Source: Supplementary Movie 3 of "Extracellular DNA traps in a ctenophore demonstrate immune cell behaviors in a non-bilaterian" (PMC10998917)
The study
The authors mechanically dissociate whole adult comb jellies (the ctenophore Mnemiopsis leidyi), keep the isolated cells alive in filtered seawater, expose them to microbes or chemical agents, and examine how the cells respond. Oyster (Crassostrea gigas) hemocytes are studied for comparison.

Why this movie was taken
It is part of the basic description of how isolated Mnemiopsis cells of different shapes behave when bacteria are present. It follows a live, motile stellate cell (a cell with long pseudopodia) in a culture given killed, fluorescently labelled E. coli. Single panel: grey is transmitted light (the caption says brightfield, the frame label says DIC); red is E. coli, in the channel labelled "Rhoda". The exact dye is not stated for this movie; elsewhere the paper uses pHrodo- and TxRed-labelled E. coli. No cell or DNA marker is mentioned. The printed clock runs from 0 to 5 min over 12 frames. Scale bar 10 µm.

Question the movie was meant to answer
How does a stellate cell behave over a few minutes among bacteria, and where are the bacteria relative to it?

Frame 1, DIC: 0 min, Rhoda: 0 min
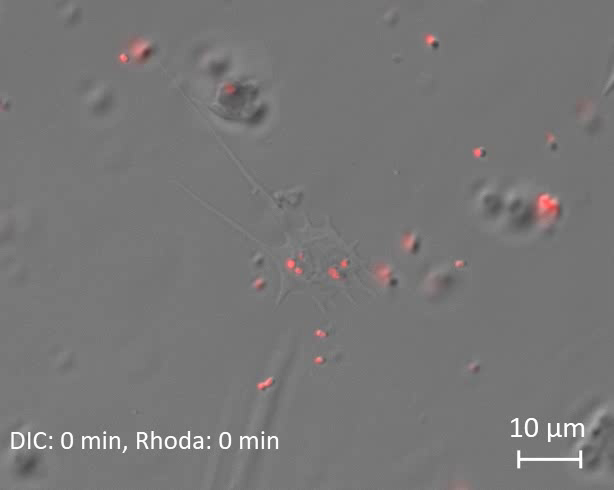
The central stellate cell is spread thin on the substrate like an amoeboid immune cell, holding its body flat and probing its surroundings. Short spikes ring a body roughly 15 µm wide, and two fine processes reach much farther from one side, the longer nearly 30 µm, passing a small granular clump and ending near labelled *E. coli*. Such projections are normally built by actin polymerising against the membrane, while adhesion and contraction let the cell crawl. In other phagocytes, they catch particles and draw them in before membrane closes around them as a phagosome; whether these do so is what the next five minutes can test. The bacteria are dead, so any directed movement must come from the cells or from drift.

About five bacterial spots already lie within the cell's outline, in two groups over the central body rather than out in the spikes. That pattern suggests earlier uptake, but bacteria stuck on top of so thin a cell would look similar. Bacteria outside the cell fluoresce too, so brightness alone cannot report an acidified phagosome. Several free bacteria sit within a few micrometres of its margin, potentially within reach. A rounder neighbouring cell also carries one bacterial signal, inside or on its surface.

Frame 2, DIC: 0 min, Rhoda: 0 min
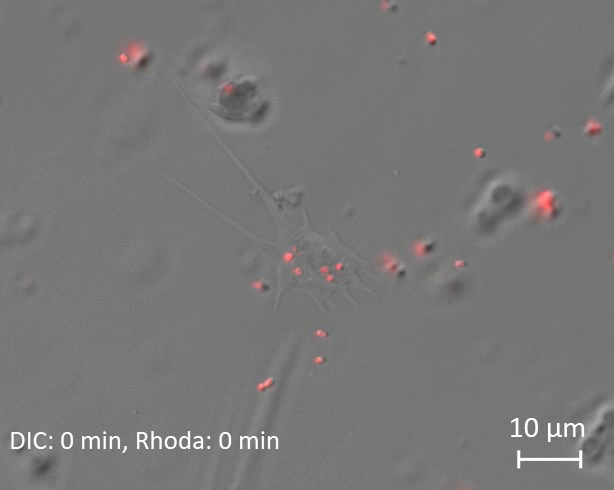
The stellate cell is remodelling its edge while staying anchored. Its upper margin has changed from separate spikes into a broader slope of membrane running up to the base of the longest process and the granular clump there, while the lower spikes and both long processes largely hold their positions. Actin-driven protrusion at one edge, with adhesions keeping the others in place, would probably produce this within the half minute or so between frames.

The bacteria over the body shift by about a micrometre: the right-hand group moves inward and now resolves into three spots, so my count of five rises to about six. Bacteria settled outside barely move, which rules out stage drift and means these ones travel with the cell. That fits phagosomes carried in flowing cytoplasm, but bacteria stuck to a moving surface would do the same.

No new capture is visible. The two blurred bacteria beyond the right margin shift slightly, and the floating cell pair or clump turns, as expected for suspended material.

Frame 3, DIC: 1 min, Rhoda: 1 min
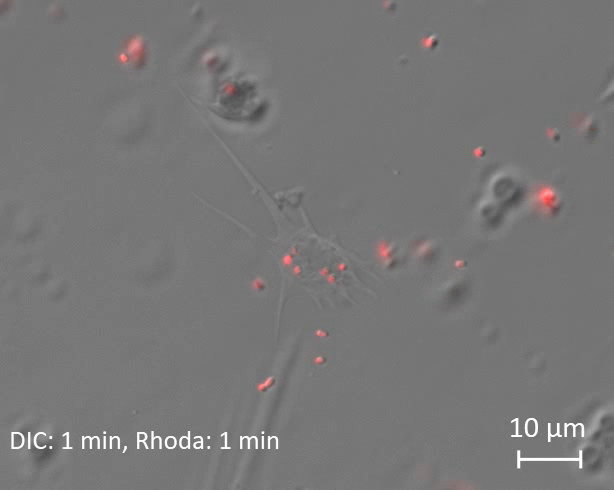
The stellate cell is redistributing its reach, drawing in one process while pushing out another. The shorter of its two long processes has pulled back by roughly 5 µm, while a spike at the lower left of the body has lengthened by about the same amount. The longest process keeps its length and its contact with the granular clump, so the cell is not retracting as a whole. Growth at one tip probably reflects actin assembly, and shortening at the other reflects detachment with disassembly or rearward actin flow. The new extension passes between nearby bacteria without touching any, which looks more like exploration than targeted capture.

The six bacterial spots stay over the central body and shift by only about half a micrometre or less, still in two groups. They do not follow either process, so whether inside or stuck on top, they are tied to the body. No free bacterium is captured; those beyond the right margin drift and blur as suspended particles would.

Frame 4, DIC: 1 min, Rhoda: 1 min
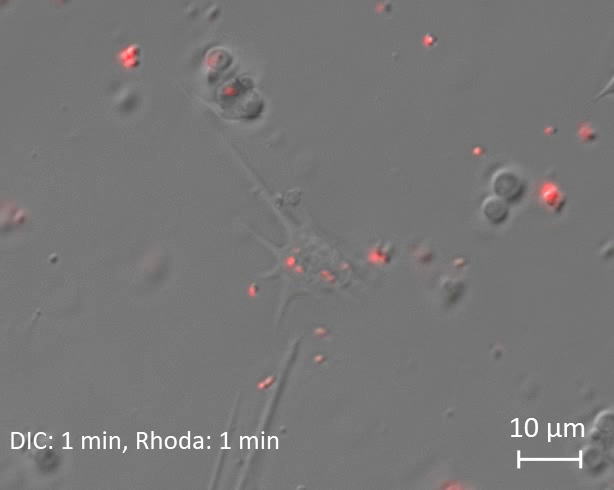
The stellate cell continues to swap protrusions on the side facing the nearest free bacterium. The second long process, which had already begun to withdraw, now looks only about half as long and thicker at its base. The lower-left spike is also shorter and broader, so its recent extension was brief. Between them, the cell has put out a short new projection that ends within about 2 µm of the bacterium. Withdrawal probably combines actin disassembly with rearward flow, freeing membrane and actin for new growth. A focus shift may hide the finest tips and exaggerate the shortening.

That bacterium moves about 1 µm away from the body, while those settled below the cell barely move. The projection may have nudged it, or it may simply be loosely attached; it is not captured.

The body-associated bacteria keep their two groups; the rightmost dims, probably through focus. The rounder neighbour now resolves into a cluster of rounded bodies, at least two overlapping bacterial signal.

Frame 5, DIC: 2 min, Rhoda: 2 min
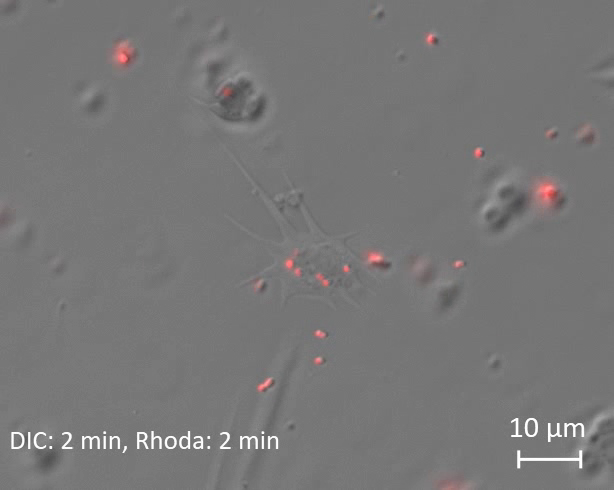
The stellate cell is giving up reach on its longest process while a new one touches the nearest free bacterium. The longest process no longer continues past the rounded neighbour, where it was still traceable half a minute ago, so it has probably pulled back by about 10 µm. The short projection on the bacterium's side has meanwhile lengthened to about 7 µm and runs alongside or over it, while the bacterium sits about 1.5 µm closer to the body. The process may be pulling it in, as filopodia can in other phagocytes, but wobble of a loosely attached particle would look the same. Its signal dims while neighbouring settled bacteria stay bright, perhaps because it tilted or lifted. It remains outside the body.

Focus now favours the thin cell edge, so some newly visible spikes may not be new, but it cannot explain a process that vanishes. The second long process appears about 10 µm long, so my earlier estimate of its withdrawal was probably exaggerated. The lower-left spike has shortened further, consistent with continued protrusion turnover.

Six spots remain over the body, and the rightmost is bright again, supporting focus as the cause of its dimming. Their shared sharpness with so thin a cell still cannot establish internalisation.

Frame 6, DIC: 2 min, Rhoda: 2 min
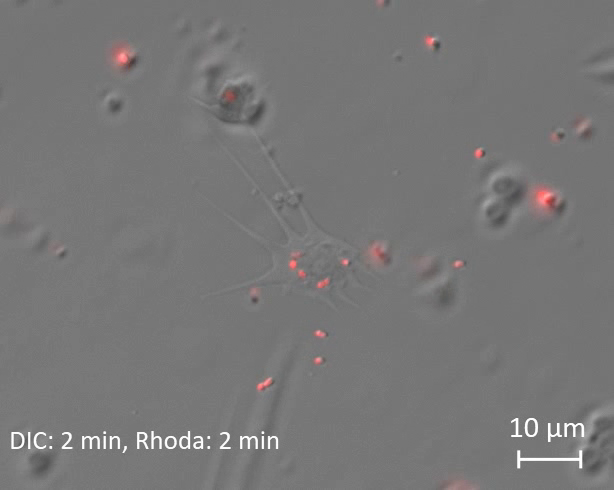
The stellate cell has swung toward outward growth, with several processes lengthening within one interval. Beyond the granular clump, a beaded process now runs about 12 µm farther, parallel to the longest one, and appears to reach the rounded neighbour's edge; only about 5 µm of it was visible before. The second long process gains about 5 µm, and so does the short projection that had touched the free bacterium, which is now a substantial lower-left process; the older downward spike beside it has almost gone. Rapid actin polymerisation at the tips probably drives the growth, although part of the thin beaded process may have come into focus. Meanwhile the upper-right margin smooths as its spike disappears, so growth remains local.

The lower-left process now extends past the nearest free bacterium, which sits about 1 µm farther out. That weakens my earlier suggestion of pulling in: it was contacted or nudged at most. In a macrophage line, filopodia likewise held surface-bound *E. coli* without drawing them inward, and uptake needed a broader sheet of membrane pushed underneath (PMC3791455).

Over the body, the paired bacteria reorient and the rightmost shifts about 1 µm, while settled bacteria outside stay put. Such independent movement suits phagosomes in moving cytoplasm, but surface flow could also produce it.

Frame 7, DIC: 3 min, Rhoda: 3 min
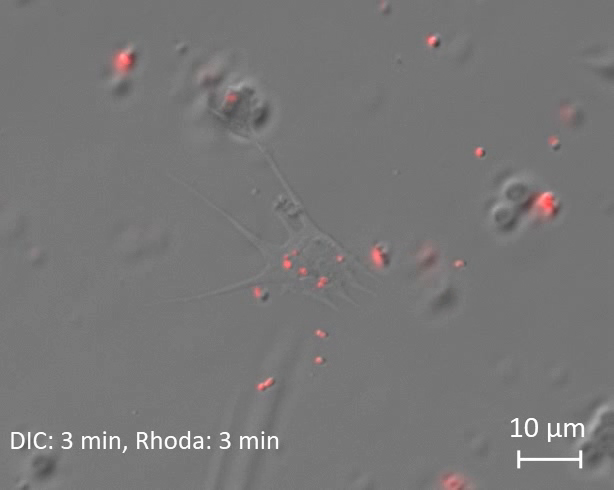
The stellate cell is becoming lopsided, extending on one side while giving up its original longest process. The second long process gains another 6 µm or so and the lower-left process about 8 µm, so their growth now spans two intervals and looks sustained, probably through continued actin assembly and new adhesions. The longest process is gone beyond the granular clump, while the clump itself turns and jumps about 1.5 µm toward the body. Losing some 15 µm in about half a minute, with attached material pulled back, suggests release and recoil under tension; focus is a weaker explanation, because the parallel process alongside stays sharp and still reaches the rounded neighbour. A small bead that lay beside the lost process from the start has not moved, so it is probably stuck to the substrate and not part of the cell.

The left margin, leftmost bacteria and rightmost bacterium all shift about 1 µm toward the growing processes, while settled bacteria stay put. The cell may be starting to move that way, yet its opposite spikes remain attached.

No capture occurs: the bacterium by the lower-left process stays outside. The floating cell pair drifts against a bacterial clump, without visible engulfment.

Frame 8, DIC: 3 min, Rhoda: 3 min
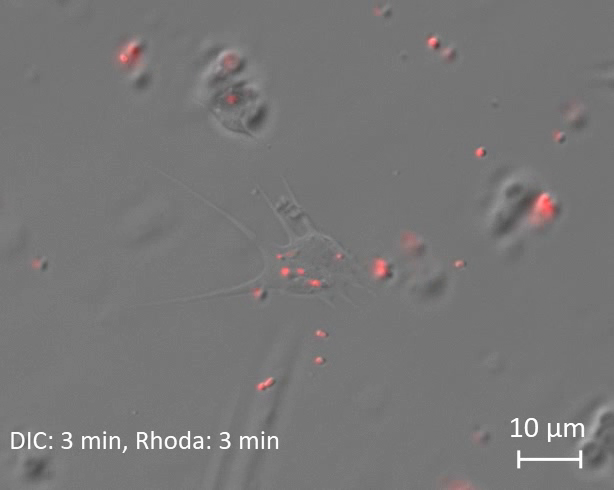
The stellate cell starts to pull in its right side, opposite the growing processes, and lets go of its rounded neighbour. The right margin of the body draws back by roughly 3 µm, up to the rightmost bacterium, and the spikes beyond it fade or shorten. The second long process gains about 3 µm and the lower-left process about 2 µm, a third but slower interval of growth. Contraction at one side with extension at the other strengthens the case for polarisation, although the left margin has barely advanced.

The beaded process that reached the neighbour now stops about 8 µm short, and the neighbour keeps a pointed corner where it met. Detachment followed by recoil or actin disassembly would fit, so this contact was probably brief.

The longest process again runs past the granular clump, about level with the fixed bead. The clump stays in its displaced position, so release and recoil still fit, and this is probably regrowth.

Over the body, the leftmost bacteria separate by about 2 µm and seven spots now resolve. The larger left-hand one and the lower pair shift about 1 µm, while the rightmost stays put. Local cytoplasmic or surface flow probably carries them separately. The free bacterium beside the lower-left process has not moved, and no capture is visible.

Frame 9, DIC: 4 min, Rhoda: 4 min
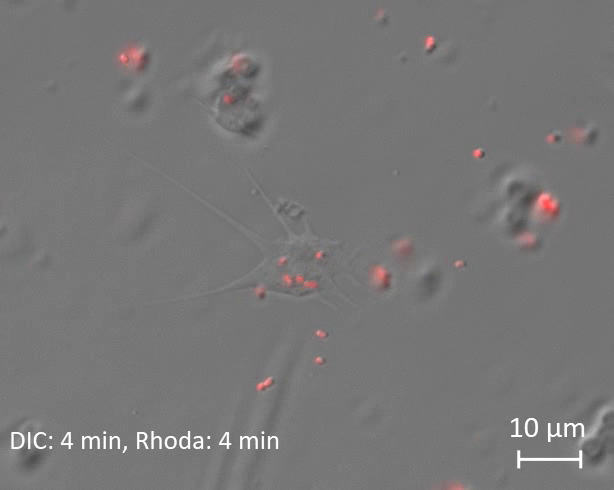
The stellate cell keeps drawing in its rear while only one of its two leading processes grows. The right margin withdraws further toward the body, leaving thin spikes that look like retraction fibres still stuck to the substrate, probably as actomyosin contraction detaches weaker adhesions. The second long process gains another 5-6 µm, but the lower-left process stalls, so growth is no longer shared by both. The left margin barely advances, so the cell is polarising more than crawling.

The longest process now extends about 4 µm beyond the fixed bead, passing beside it, which supports regrowth. The beaded process is no longer visible beyond the granular clump, and the neighbour's corner looks blunter but has not gone, which fits a brief contact without proving it.

Over the body, the rightmost bacterium moves about 3 µm inward with the retracting side. The lower ones shift roughly 1 µm into a row, and the leftmost pair no longer resolves separately. Cytoplasmic flow carrying phagosomes fits, but so does rearward surface flow. The bacterium beside the lower-left process stays put, with no capture. The floating cell clump shows a second bacterial signal, which rotation or drift could bring into view.

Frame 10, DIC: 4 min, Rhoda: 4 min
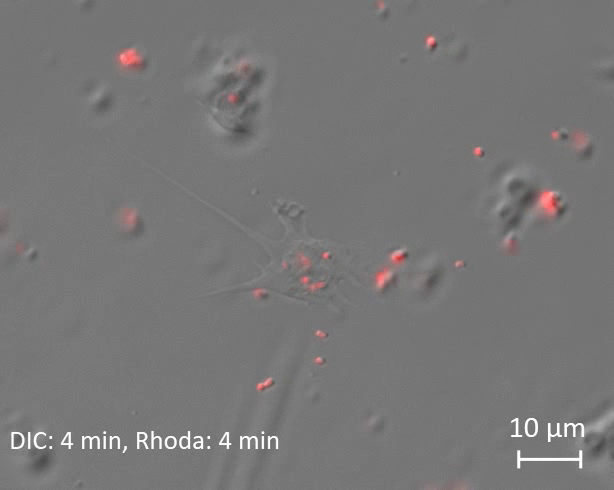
The stellate cell has stopped building a front and is now withdrawing on its leading side too. The lower-left process, stalled last time, loses about 8 µm, and the second long process shortens slightly. The longest process disappears beyond the granular clump, leaving short, broad stalks still holding the clump, while the fixed bead beside its path stays where it was. Detachment followed by recoil or actin disassembly would fit, although the thinnest tips may have left focus. The right side stays drawn in, so some polarity remains, but my earlier reading of a lasting leftward front now looks too strong: this is more likely a fluctuation in an anchored, probing cell.

Over the body, the rightmost and two lower bacteria shift about 1 µm away from the former front, while settled bacteria outside stay put. The left member of the lower row is gone, and a blurred signal appears about 4 µm away, higher in the body. One bacterium probably moved and changed height, but whether inside the cell or over its surface remains unresolved.

The bacterium beside the lower-left process is left in place as the process shortens, with no capture.

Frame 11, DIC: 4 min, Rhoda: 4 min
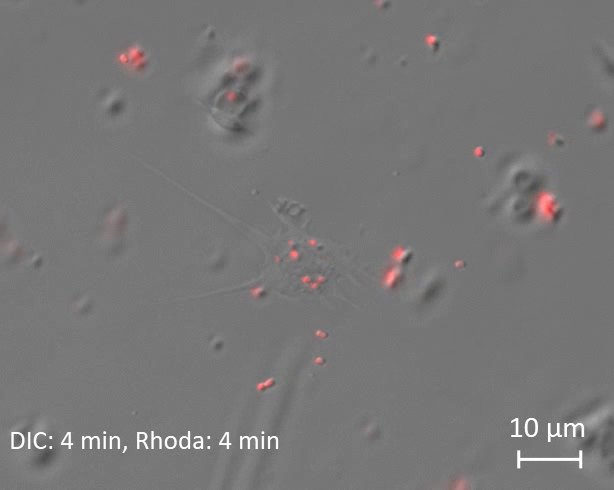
The stellate cell resumes reaching with one process on its left, so the withdrawal I noted last time was partly reversed. The lower-left process regains about 4 of the 8 µm it lost, probably through renewed actin assembly at the tip, although it is faint enough for focus to contribute. The second long process keeps its length, so the two extend independently. The body stays anchored.

Over the body, the upper bacteria move together toward the upper margin, where the stalks hold the granular clump: the rightmost by about 3 µm, the others by about 1.5-2 µm. The lower three barely travel, bunching from a row into a triangle. Regional cytoplasmic flow or motor-driven transport of phagosomes would fit, but so would surface flow. The blurred signal sharpens into two spots, again giving seven in all, so it was probably two bacteria rather than the one I inferred.

The bacterium beside the lower-left process remains uncaptured. The floating clump loses its second bacterial signal, favouring loose association or rotation over uptake.

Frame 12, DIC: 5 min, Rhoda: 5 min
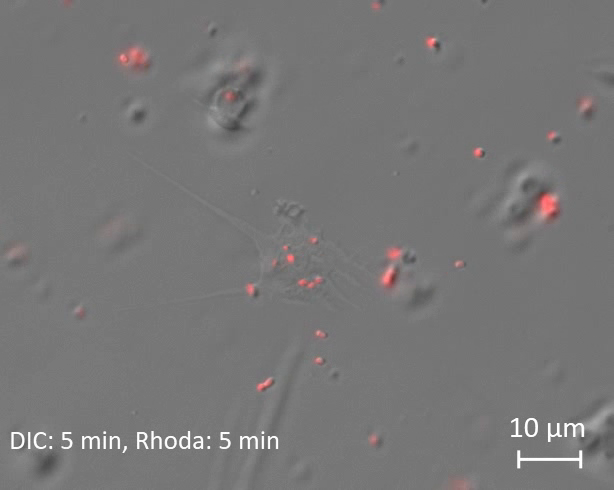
The stellate cell reaches out on the left again: the lower-left process gains about 8 µm, matching its fastest earlier extension, while the second long process holds its length. Fast actin assembly probably drives this, although so faint a tip may partly have come into focus. Fine, nearly parallel fibres also show more clearly across the opposite side, where the margin has withdrawn by about 4 µm since the start. The left margin has advanced by roughly 2 µm, so the cell has shifted slightly to the left but remains stretched between attachments and has not crawled away.

The lower-left process now lies across the nearest free bacterium, close to the body's corner, and the bacterium shifts about 1 µm outward along it. Contact or adhesion is likely, but that direction argues against being drawn in, and no engulfment is visible. A very faint, blurred labelled patch appears over the left margin; it may be a suspended bacterium drifting above the cell.

Over the body, seven spots remain. The left-hand ones move about 1 µm toward the growing process while the rightmost shifts slightly the other way, again suggesting local flow. Over five minutes the cell keeps probing and carries these bacteria with it, but no uptake is seen; earlier phagocytosis is plausible, not shown.

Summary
The stellate cell behaves like an anchored, probing amoeboid cell: its thin body stays nearly in place while long processes grow and withdraw, probably through actin assembly, adhesion and contraction. At 0 min two long processes reach out from one side. By 1 min the second has drawn back while shorter projections extend, though focus exaggerates some loss, and by 2 min the longest has probably lost about 10 µm. From 2 to 3 min the second long process and the lower-left process lengthen together, and a beaded process briefly reaches the rounded neighbour. At 3 min the longest process withdraws to the granular clump, and the clump jumps about 1.5 µm toward the body. From 3 to 4 min the right margin retracts by about 4 µm, leaving fibres, and the lower-left process then stalls, shortens and regrows. By 5 min the two leftward processes extend roughly 25 µm, while the longest process, after a brief regrowth, is no longer visible beyond the clump. The left margin advances only about 2 µm, so polarity produces a slight shift without sustained crawling. Six or seven bacterial spots rearrange over the body by up to 3 µm between frames, while settled bacteria outside hardly move, so the cell is probably moving them.

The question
The movie answers this partly. It shows clearly how the cell behaves: it remodels its long pseudopodia within half-minute intervals while its body shifts only a few micrometres (compare 0, 1, 3 and 5 min). It also shows that bacteria lie over the central body throughout, and others lie free nearby. From 2 min a process lies alongside or across the nearest free bacterium, but that bacterium wobbles by about 1 µm and ends outside the body, without visible engulfment. The authors' caption describes the cell as phagocytosing; whether the body-associated bacteria are inside is not settled by this movie, since a cell this thin gives no depth information and bacteria outside also fluoresce. Their movement with the cell makes earlier phagocytosis plausible.

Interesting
The body-associated bacteria move separately, most clearly from 3 to 5 min, breaking up and regrouping. That could reflect phagosome transport or surface flow; I am confident of the movement, not its location. Confocal stacks with a membrane dye, quenching of external fluorescence, and actin or microtubule inhibitors would separate these.

A process appears to touch the rounded neighbour from 2 to 3 min, and the neighbour keeps a pointed corner afterward, which becomes blunter. This could be transient adhesion, signalling or chance; I am moderately sure of contact. Membrane labels in two cells, with calcium imaging, could test exchange or response.

The granular clump moves toward the body at 3 min, just as the longest process withdraws, and stays there. That could mean the processes hold it under tension and pull it in, or that the neighbouring process pushed it; I am confident of the movement, not of the force. A small bead beside the same process never moves in five minutes and was there before the process withdrew, so it is more likely substrate-bound debris than membrane shed during retraction. Cutting one process with a laser, or blocking myosin, would test for tension.

